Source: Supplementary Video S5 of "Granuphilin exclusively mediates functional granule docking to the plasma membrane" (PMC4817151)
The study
The authors made pancreatic beta-cell lines from granuphilin-knockout mice, put back fluorescent granuphilin with an adenovirus, and compared the behaviour of insulin granules with and without granuphilin near the plasma membrane.

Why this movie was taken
It follows granuphilin-positive granules in a living cell of the put-back line, in experiments where cells are depolarised with high potassium (60 mM KCl) at 37 °C. Imaging is TIRF, which lights only about the 100 nm next to the coverslip, so brightness also depends on distance from the glass. Insulin-Venus labels granule cargo (green; Venus is dimmer at acidic pH); Kusabira-Orange-granuphilin is red. The panels are unlabelled; from the colours, left appears to be insulin, middle granuphilin (both grey), right the merge. Frames are 103 ms apart; the printed clock runs from 0 to about 4.0 s. Its zero relative to stimulation is not stated. The scale bar length is not given.

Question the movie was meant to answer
How do the insulin signal, the granuphilin signal and the position of individual granules behave over time during stimulation, and do neighbouring granules differ?

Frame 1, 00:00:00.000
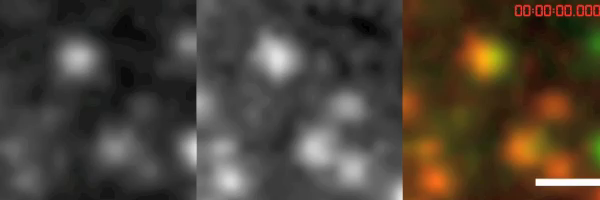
This is a thin slice of cytoplasm against the plasma membrane of a beta cell, where insulin granules wait to be released. Granuphilin is known to bind Rab27a on the granule and syntaxin-1a with Munc18 on the plasma membrane. It thereby docks granules while restraining their fusion, and beta cells lacking it dock fewer granules yet secrete more. Depolarisation with high potassium opens voltage-gated calcium channels, and the calcium entry drives SNARE-mediated fusion. The movie asks whether a granuphilin-bearing granule can still fuse, and whether it stays put beforehand. Fusion should neutralise the acidic lumen, so Venus would flash and then fade as cargo escapes; a granule that merely retreated would dim in both channels without a flash.

At clock zero the granules are already unequal. One carries strong insulin and granuphilin signals together, as expected of a filled granule close to the membrane. A cluster of neighbours has clear granuphilin but weaker insulin, probably from less cargo, a more acidic lumen or greater depth. At the field's edge, insulin spots show little granuphilin. The two markers sit slightly offset on the brightest granule, which may be channel misalignment. One frame cannot establish docking or the stage of stimulation, and no cargo cloud suggests fusion yet.

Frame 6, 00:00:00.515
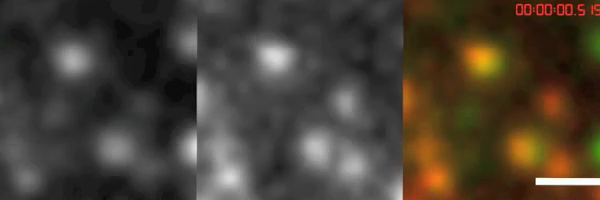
The granuphilin-bearing granules hold their places through this half second, as expected if they are tethered at the plasma membrane. The brightest granule and the neighbouring cluster only jitter by a fraction of their apparent width, with no sustained drift. A freely diffusing granule would probably wander further, although half a second is too short to prove docking.

No granule fuses. The brightest one keeps both insulin and granuphilin, without the Venus flash that lumen neutralisation should give or a spreading cargo cloud. In the cluster, the granule with the most insulin looks slightly brighter in Venus by the end, but the change is close to the flicker between frames, so I would not yet read it as approach to the membrane or a pH rise. Granuphilin flickers too, without lasting loss.

The marker offset on the brightest granule comes and goes, so fixed channel misalignment alone, suggested earlier, does not explain it; small granule movements or noise probably contribute.

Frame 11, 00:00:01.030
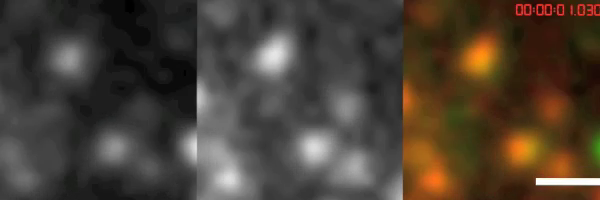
A granuphilin-poor insulin granule at the field's edge leaves the evanescent layer or empties, while its granuphilin-bearing neighbours stay put. Its insulin signal holds to about 0.62 s, drops sharply by 0.72 s and is nearly gone by 1.03 s. Neither a Venus flash nor a spreading cargo cloud precedes the loss, so retreat from the membrane or sliding out of view is at least as likely as fusion. A flash shorter than one frame, or cargo escaping beyond the cropped edge, could be missed. The other granuphilin-poor granule at that edge persists, so low granuphilin does not by itself predict loss.

The brightest granule and the cluster keep their granuphilin and move by only a fraction of their width, still consistent with tethering. From 0.72 s the brightest granule's insulin signal runs roughly a tenth weaker while its granuphilin stays strong. A retreat should dim both, and bleaching should also dim the neighbours, whose insulin signal holds. A small fall in lumen pH, or noise, is a better guess. The cluster granule's earlier Venus rise did not last, supporting flicker.

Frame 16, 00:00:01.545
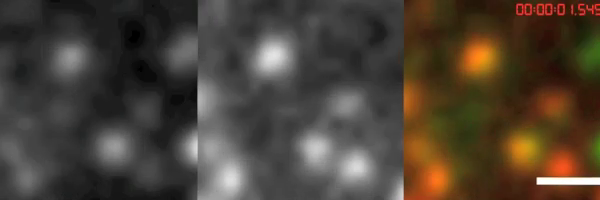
A granuphilin-poor insulin granule enters the evanescent layer at the field's edge, while the granuphilin-bearing granules stay where they were. Its insulin signal is only a faint haze at 1.13 s, is distinct by 1.24 s, then fluctuates and lies slightly further into view by 1.55 s, with no matching granuphilin spot. This is probably a mobile, weakly tethered granule moving in depth, sideways, or both. If it is the granule lost earlier, its return argues against fusion as the cause of that loss, but a newcomer cannot be excluded.

The brightest granule and the insulin-rich cluster member keep both markers and only jitter, still consistent with tethering; neither shows a Venus flash or cargo cloud. The neighbouring insulin-poor cluster granule ends with stronger granuphilin, but that signal rises and falls between frames without a comparable Venus change. I would not yet call it granuphilin recruitment or approach to the membrane.

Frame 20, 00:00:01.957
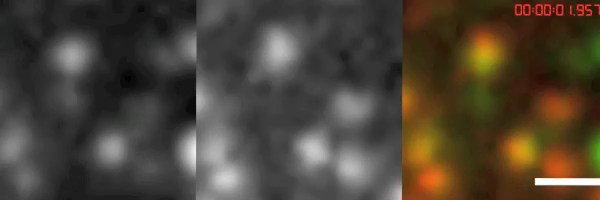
The brightest granuphilin-bearing granule shifts its marker balance and begins to move at the end of this interval. Through 1.75 s insulin and granuphilin largely overlap; by 1.85 s they separate slightly, and at 1.96 s granuphilin is weaker and displaced to one side by roughly a quarter of the spot width, with Venus a little stronger and lagging behind. Approach to the membrane should brighten both, so opposite changes hint at a slight rise in lumen pH or granuphilin rearranging on the granule surface. But the step rests on one or two frames, with no sharp flash or cargo cloud, so I would not call it fusion. Beside it, an insulin spot with little granuphilin sharpens out of faint haze from 1.85 s. As nothing has been released yet, this is probably another granule moving closer.

At the opposite edge from the mobile granule, a granuphilin-bearing granule gains Venus from about 1.75 s, perhaps by moving closer. The mobile granule dims by 1.65 s; at 1.75 s a bright insulin spot is back at the edge and a fainter one lies further in, so at least two granuphilin-poor granules probably come and go there. The insulin-poor cluster granule's stronger granuphilin does not last, supporting flicker over recruitment.

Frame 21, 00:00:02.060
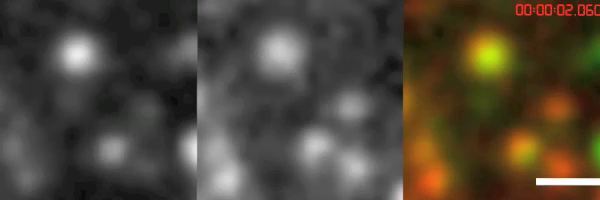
The brightest granuphilin-bearing granule has probably begun to fuse. Its Venus signal jumps within one 103 ms frame to about 1.5 times its earlier level, well beyond the earlier flicker, while the insulin-rich cluster granule does not brighten, so brighter illumination is not the cause. Granuphilin on the same granule does not rise in step: its peak is little changed and its spot becomes rounder and broader. Approach to the membrane should brighten both markers, so a fusion pore that lets protons out and relieves Venus quenching fits better, though some inward movement could add to it.

The granule also lurches sideways. Its insulin now follows the granuphilin shift seen at 1.96 s, and both markers sit about a quarter of the spot width from where they were at 1.85 s, while the cluster has not moved with them. A change in tethering as fusion starts is one guess.

Insulin remains a compact spot without a clear spreading cloud, so cargo has probably not yet left in bulk; fading over the next frames would be the test. The broader granuphilin spot might mean it is starting to spread into the plasma membrane, but one frame cannot show that. The granuphilin-bearing cluster stays in place without a flash, so neighbours under the same stimulus behave differently.

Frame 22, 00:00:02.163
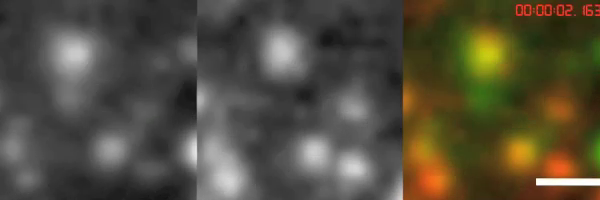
The granule is releasing insulin. One frame after the jump its Venus peak has dropped and the signal has widened into a broad cloud. Venus rises across most of the field, but most strongly around the granule and less with distance, with no such rise in granuphilin. Brighter illumination would not fall off from this one site, so the rise is best explained by cargo escaping through an open pore and diffusing along the narrow gap between cell and glass. Much insulin still sits at the site, so emptying is incomplete.

The insulin spot beside the granule brightens and seems to join it. The cloud adds about as much at that distance on every side, so most of this brightening is probably released cargo lying over the granuphilin-poor granule that had already sharpened there.

Granuphilin stays bright on the same granule. Its spot remains broader than at any time before the jump, with a total signal that has not fallen further. Outward spreading from the fusion site would do this, although blur from the granule's sideways movement could contribute. Retreat should have dimmed both markers. The granuphilin-bearing cluster stays in place without a flash.

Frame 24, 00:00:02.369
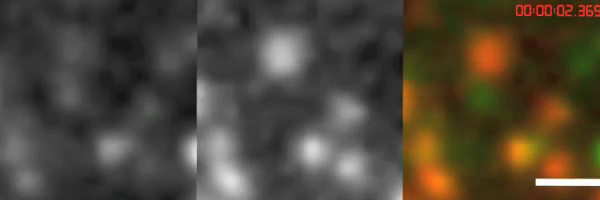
The granuphilin-bearing granule has almost certainly fused and released most of its insulin. Its Venus signal collapses within one frame, by 2.27 s, to below its level before the jump, while a ring around it stays raised: the cargo has left the centre and is still spreading outward. By 2.37 s, about 0.3 s after the jump, the cloud has faded and the site keeps only about a third of its earlier signal above its surroundings. This is more than a flicker settling back. Granuphilin stays bright at the site, which argues against retreat, and neighbouring granules keep their Venus, which argues against bleaching or lost focus. Resealing and reacidification could dim Venus too, but would not make a spreading ring.

Granuphilin therefore does not leave with the cargo. Its peak is about a sixth lower than before the event and its spot broader, with nearly the same total, so some may have moved outward around the site. The rest may remain on a granule membrane that has not flattened, or be held by syntaxin-1a; these frames cannot separate the two.

The insulin spot beside the granule outlasts the cargo, supporting a separate, granuphilin-poor granule. The granuphilin-bearing cluster stays in place without fusing, so carrying granuphilin neither prevents fusion nor ensures it.

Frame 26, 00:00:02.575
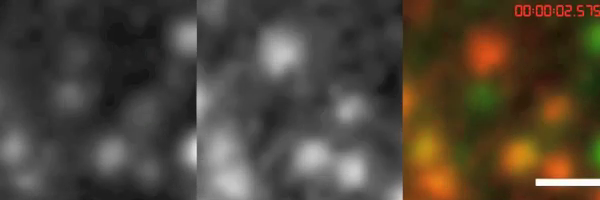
The fused granule stays empty of insulin while granuphilin persists at its site. Venus there remains close to background for another 0.2 s, which weakens a transient dip and supports lasting cargo loss; a granule that had resealed with most of its insulin should still show some signal. Granuphilin keeps its place and most of its brightness with only small changes of outline, so it neither disperses quickly nor follows the cargo. The separate insulin spot beside it persists, again supporting a neighbouring granule rather than trapped cargo.

At the edge where the mobile granule was seen, a granuphilin-poor insulin spot appears within one frame, at 2.58 s, after only faint haze. Probably the mobile granule, or another like it, has moved into the evanescent layer, but a fusion flash would look the same at first. Whether Venus then spreads and fades would separate them.

The granuphilin-bearing cluster holds position without flashing, and its changes stay within flicker.

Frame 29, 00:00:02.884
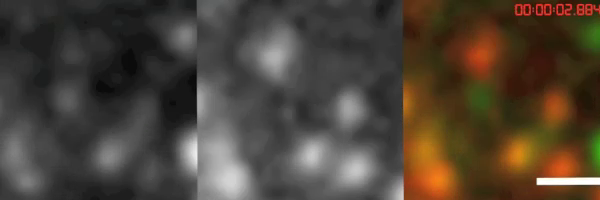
The fused granule's granuphilin is probably starting to disperse, about half a second after the cargo left. Its spot is compact at 2.68 s, then dims and draws out at 2.78 s, and is weaker, broader and irregular by 2.88 s. Granuphilin nearby holds or brightens, so a general loss of light is unlikely. Sliding into the plasma membrane as the granule flattens would give this look, but so would the emptied granule tilting or retreating, and single-frame shape changes are near flicker. Most granuphilin remains at the site, and Venus does not return, supporting lasting emptying.

The granuphilin-poor insulin spot that appeared at the edge stays bright for 0.3 s without spreading or fading, which favours a granule arriving over a fusion flash.

Beside the insulin-rich cluster granule, a faint Venus streak strengthens, weakens and returns. It overlies haze already there and no flash precedes it, so a deeper insulin granule is likelier than released cargo. The cluster's granuphilin only fluctuates in place.

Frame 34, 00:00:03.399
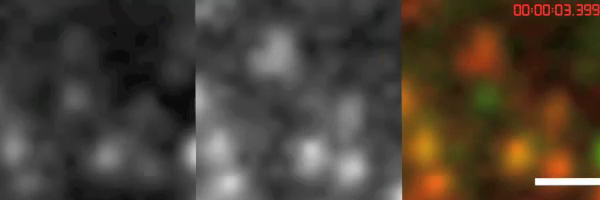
The emptied granule keeps most of its granuphilin for about a second after the cargo left, but part of it has probably gone for good. The spot is more compact at 2.99 and 3.19 s, so its outline fluctuates, yet since 2.78 s its signal has averaged about 30% below its level before the flash. Granuphilin on the neighbours shows no comparable drop, so bleaching and general loss of light do not explain it. Escape into the plasma membrane is the likeliest cause: in the same kind of cells, granuphilin has been reported to fall abruptly at fusion by lateral diffusion (PMC10511056). A slight retreat or tilt of the emptied granule remains possible. Venus at the site stays near background apart from faint haze, so nothing suggests refilling or recapture with cargo. The separate insulin granule beside it persists.

The mobile granuphilin-poor granule at the edge dims within one frame by 2.99 s, partly returns, then is nearly gone by 3.40 s. When it fades, a fainter insulin spot shows further into the field, either the same granule displaced or a second one. This fits movement in depth or sideways better than release.

In the cluster, the insulin-poor granule's granuphilin weakens and elongates in the last two frames, perhaps tilting or moving slightly deeper. Its two neighbours hold position, and none of the three flashes.

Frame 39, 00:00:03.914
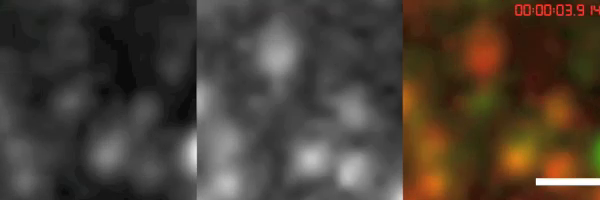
The emptied granule still holds most of its granuphilin about 1.6 s after the cargo left. Its granuphilin spot is compact again by 3.50 to 3.61 s, lengthens, then ends rounder, so the lopsided shape at 3.40 s was mostly fluctuation. The average signal neither recovers to its level before the flash nor falls further, so the loss looks partial and then stops. Venus there stays near background, so the granule shows no sign of refilling. The remaining granuphilin is probably held on a persisting granule membrane or by its plasma-membrane partners.

The granuphilin-bearing granule at the edge opposite the mobile one behaves differently. Its Venus weakens unevenly and is faint by 3.81 s, while its granuphilin becomes dimmer and more diffuse. Loss of both markers without a flash fits retreat or tilting better than fusion, although two frames cannot show that it has undocked.

In the cluster, the insulin-poor granule's granuphilin becomes compact again, so its earlier weakening was not lasting retreat. All three members stay in place without a flash. The edge where the mobile granule sat is now dim, and a faint granuphilin-poor insulin spot wanders further into the field, shifting visibly from frame to frame, as expected of a granule without a firm tether.

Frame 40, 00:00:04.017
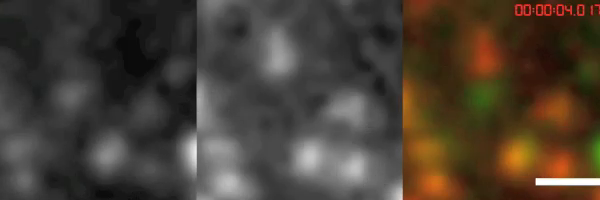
The emptied granule still holds granuphilin in the movie's last frame, about 1.75 s after most of its insulin left. Its granuphilin spot is narrower and drawn out but remains centred near the same place, while Venus there stays near background. The separate insulin granule beside it persists. This frame's shape is within the fluctuation since 2.78 s and shows no new loss, but the signal stays about a third below its level before the flash. Most granuphilin therefore outlasts the cargo while part has gone; whether the rest sits on a persisting granule membrane or is held by plasma-membrane partners remains open.

At the edge opposite the mobile granule, the granuphilin-bearing granule regains a little Venus while its granuphilin becomes flatter, which weakens my earlier retreat reading and favours fluctuation or tilting. In the cluster, the member nearest the emptied granule loses some Venus and its granuphilin broadens, but one frame without a flash is not fusion. The other two hold position.

Over four seconds, one granuphilin-bearing granule almost certainly fused while similar neighbours did not. It was already at the membrane and strayed by only a fraction of its width, creeping slowly and then lurching back just before the flash. Granuphilin therefore does not absolutely block fusion, though one event cannot show how often it is overcome.

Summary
Granuphilin links Rab27a on insulin granules to syntaxin-1a at the plasma membrane, docking granules while restraining their fusion. Calcium entry during depolarisation can drive SNARE-mediated fusion, which neutralises the lumen, brightens Venus and releases cargo.

For the first 1.9 s, granuphilin-bearing granules stayed within a fraction of their width, as expected if tethered, while granuphilin-poor insulin spots at the field's edge came and went. The brightest granuphilin-bearing granule lurched sideways by about a quarter of its width at 1.96–2.06 s, and at 2.06 s its Venus jumped to about 1.5 times its earlier level within one frame. At 2.16 s Venus spread over the field as a cloud weakening with distance from the granule. By 2.27 s the centre had collapsed inside a raised ring, and over the next few frames the site fell toward background. This granule almost certainly fused and released most of its insulin. Its granuphilin did not leave with the cargo: the spot broadened around the flash, lost about 30% of its signal by 2.78–2.88 s, then fluctuated without clear further loss to 4.02 s. The neighbouring granuphilin-bearing cluster stayed in place without a flash.

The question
The movie answers partly. It is clear for one granule: present at the membrane from 0 s, it flashed at 2.06 s, spread cargo at 2.16–2.27 s and was largely empty by 2.37 s, while most granuphilin persisted to 4.02 s. A granuphilin-bearing granule can therefore fuse without first moving in from elsewhere, though only 2 s before fusion are shown. Neighbours do differ: the cluster kept both markers without flashing and without a comparable granuphilin loss, and granuphilin-poor spots appeared, wandered and faded, probably by moving. One event cannot give a fusion probability; the same group reports elsewhere that granuphilin-bound granules fuse after stimulation, but with lower probability than untethered neighbours (PMC10511056). With no stimulus time and no unstimulated or granuphilin-lacking comparison, the movie cannot tie the event to potassium.

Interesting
1. Granuphilin only partly leaves. About a third is lost, mostly half a second or so after the cargo, whereas abrupt loss by lateral diffusion has been reported at fusion (PMC10511056). The remainder could stay on an unflattened granule membrane or be held by syntaxin-1a. Partial loss and persistence are fairly certain, their causes are not. Test: a granule-membrane marker with granuphilin, including a mutant that cannot bind syntaxin-1a.

2. The emptied granule comes to resemble its granuphilin-rich, insulin-poor neighbours, so some of these might be earlier fusion sites rather than acidic, deep or lightly filled granules. This is a guess, as no earlier fusion was seen. Test: an ammonium pulse, which should brighten acidic granules that still hold insulin but not empty ones, and imaging from before stimulation.

3. An insulin spot beside the fusion site sharpens out of haze from 1.85 s, about 0.2 s before the flash, and remains distinct at 4.02 s. Its early start makes trapped cargo unlikely. A granuphilin-poor granule might be drawn toward the site, or have arrived by chance. Confidence is low. Test: many events aligned to fusion, with a granule-membrane marker and random control sites.

